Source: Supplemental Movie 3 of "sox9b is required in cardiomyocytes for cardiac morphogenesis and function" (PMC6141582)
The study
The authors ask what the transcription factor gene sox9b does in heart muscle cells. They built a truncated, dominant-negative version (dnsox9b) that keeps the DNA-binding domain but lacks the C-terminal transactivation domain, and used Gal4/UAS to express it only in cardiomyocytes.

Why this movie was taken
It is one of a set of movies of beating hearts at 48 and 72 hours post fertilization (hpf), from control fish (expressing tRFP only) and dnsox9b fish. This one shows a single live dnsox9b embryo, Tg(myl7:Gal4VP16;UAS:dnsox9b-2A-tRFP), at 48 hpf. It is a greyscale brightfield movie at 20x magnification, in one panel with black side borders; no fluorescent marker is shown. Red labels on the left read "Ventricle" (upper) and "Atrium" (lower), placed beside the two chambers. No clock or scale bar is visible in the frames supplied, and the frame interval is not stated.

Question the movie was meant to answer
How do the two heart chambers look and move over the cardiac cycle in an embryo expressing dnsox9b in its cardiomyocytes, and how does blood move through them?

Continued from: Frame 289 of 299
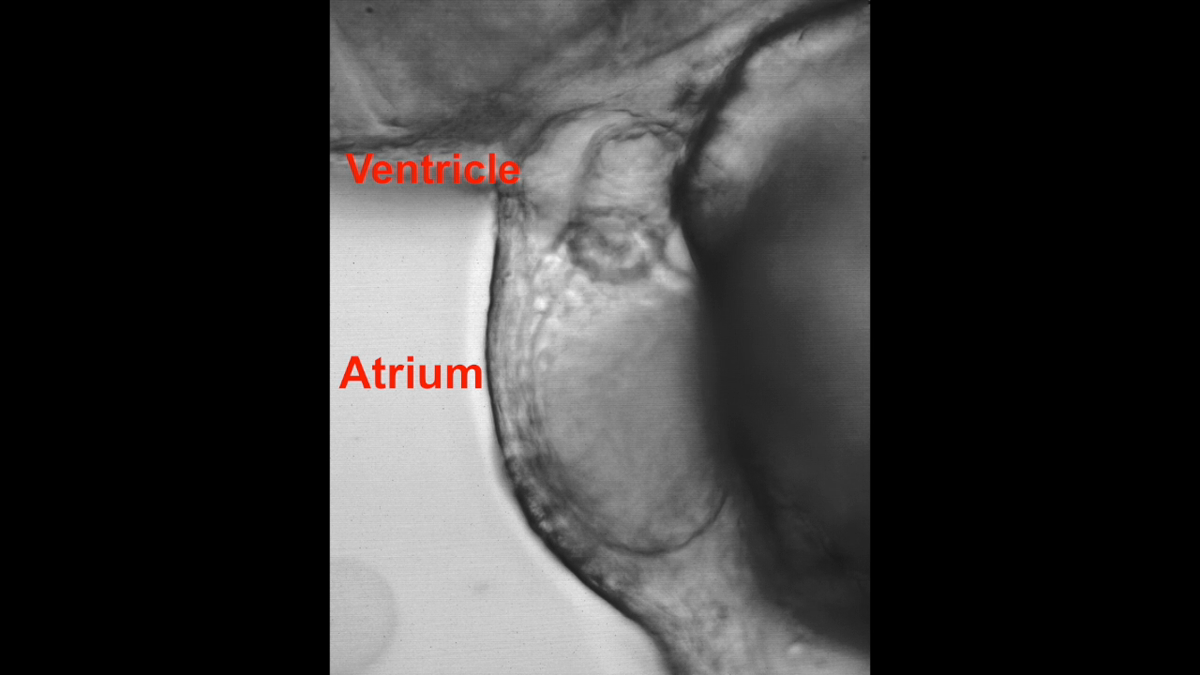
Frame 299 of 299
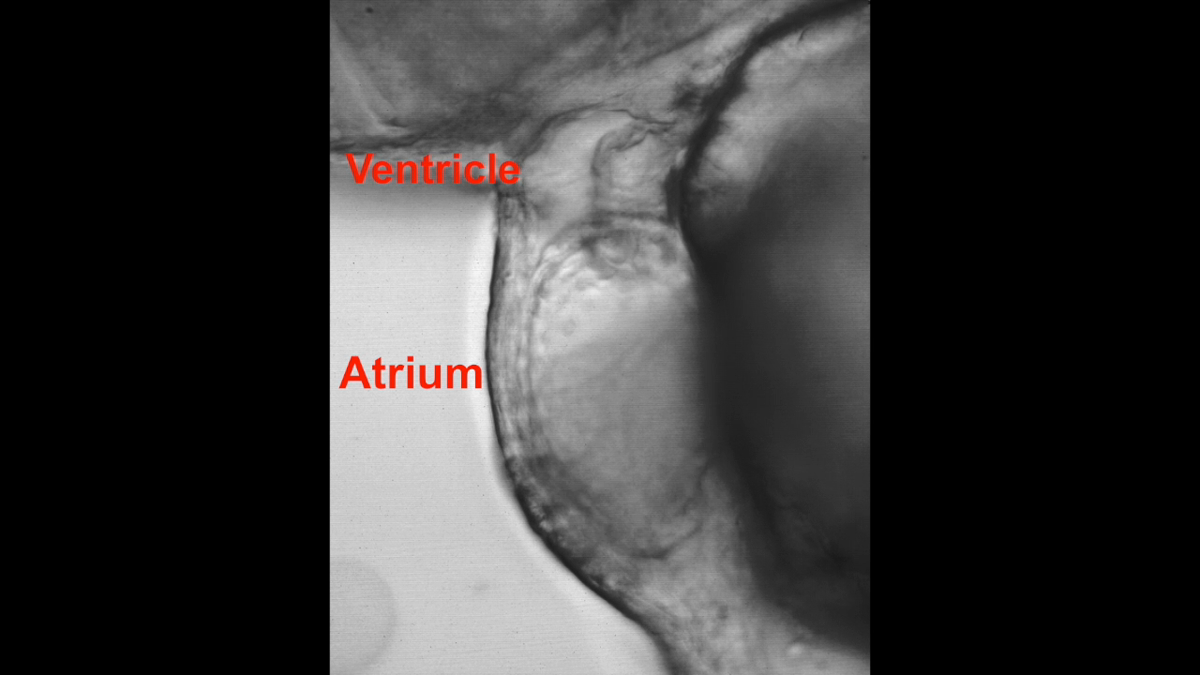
The ventricle enters systole as the atrial outlet relaxes, so conduction resumes after the third pause, as a 3:2 pattern predicts. Its outer side moves steadily inward and its wall thickens and sharpens, although the movie ends before it becomes a small bulb. A ventricle or canal that recovers excitability during each missed beat would explain the repetition, but what fails, and whether dnsox9b is responsible, cannot be told from this embryo.

The ring's headward rim lifts into a smooth arc joined to the side wall and the wedge beside the yolk closes, while the mottled core stays below, separated by a pale band. Relaxing muscle may be spreading away from matrix and folded endocardium or cushion tissue. The core and its round profiles look almost as they did at this phase of earlier beats, so they are probably attached tissue rather than blood cells retained or pushed back. None visibly crosses, so flow remains unresolved.

Late on, the tailward boundary kinks off the yolk, the next venous-end contraction at its usual interval.

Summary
The heart contracts as a wave that should pass from atrium through the canal to ventricle. Times are frame numbers, since the interval is unknown. Each atrial wave starts at the venous end, evenly every 31 to 32 frames. The side wall folds near the tail, the pinch travels headward, the atrium reopens behind it, and the atrioventricular end closes into a ring (clear near frames 1, 35, 68, 97, 130, 162, 191, 222, 254 and 286). In conducted beats this outlet then relaxes into an arc while the ventricle narrows to a small bulb (smallest near 27, 65, 122, 160, 216 and 253).

The atrial beats that close the outlet near 68, 162 and 254 get no ventricular answer: the ventricle stays broad until after the next closure, then systole resumes (110, 205, 299). Three pauses about 94 frames apart mean 3:2 atrioventricular conduction. The delay from venous start to mid-systole is about 32 frames in the first beat after a pause and about 36 in the second. That is a Wenckebach-like lengthening before the drop. Beat-to-beat timing and image noise differ between cycles, so this is not repeated footage.

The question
This movie answers the question well for motion: a venous-to-canal atrial wave (28, 99, 289), and a narrow ventricle that narrows and widens (72, 130, 205) but misses every third beat. In the paper's 48 hpf control movie the beat is regular, every 27 frames, with no three-beat pattern. The large clear space beside the "Atrium" label is most likely a distended, thin-walled atrium, because a constriction travels along it and it reopens behind (25 to 31); a dye in the lumen would settle this.

Blood flow is answered only partly. In the control, distinct cells pack both chambers and reshuffle every beat. Here no free cell is seen to cross the canal, and what looks cellular returns to the same place each cycle, so few circulating cells are in focus. Flow of clear fluid, forward or backward, is not reported. With one embryo of each kind, nothing can be attributed to dnsox9b.

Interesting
1. The ventricle misses every third atrial beat while the pacemaker stays regular, and the delay lengthens before each miss. I am confident of the pattern but not of its cause, since conduction could fail at the canal or the ventricle could still be refractory. Calcium or voltage imaging in control and dnsox9b siblings would locate the failure.

2. The heart looks almost empty of cells. The mottled material at the canal thickens and moves headward during ventricular systole (205, 299) and thins during pauses (176, 270), repeating almost exactly, so it is probably wall or cushion tissue rather than refluxing blood. Confidence is moderate, because focus is limited. Imaging of gata1-labelled red cells with a kdrl endocardial reporter would decide, and would show whether blood is missing or held up elsewhere.

3. A pale band separates the outer wall from the folded core (289, 299), possibly extracellular matrix between myocardium and endocardium; a hyaluronan-rich matrix is known there in the embryonic zebrafish heart (PMC8752364). Sox9b-dependent signals from muscle might affect this matrix, but that is a guess and confidence is low. Hyaluronan labelling with myocardial and endocardial reporters, compared with controls, would test it.

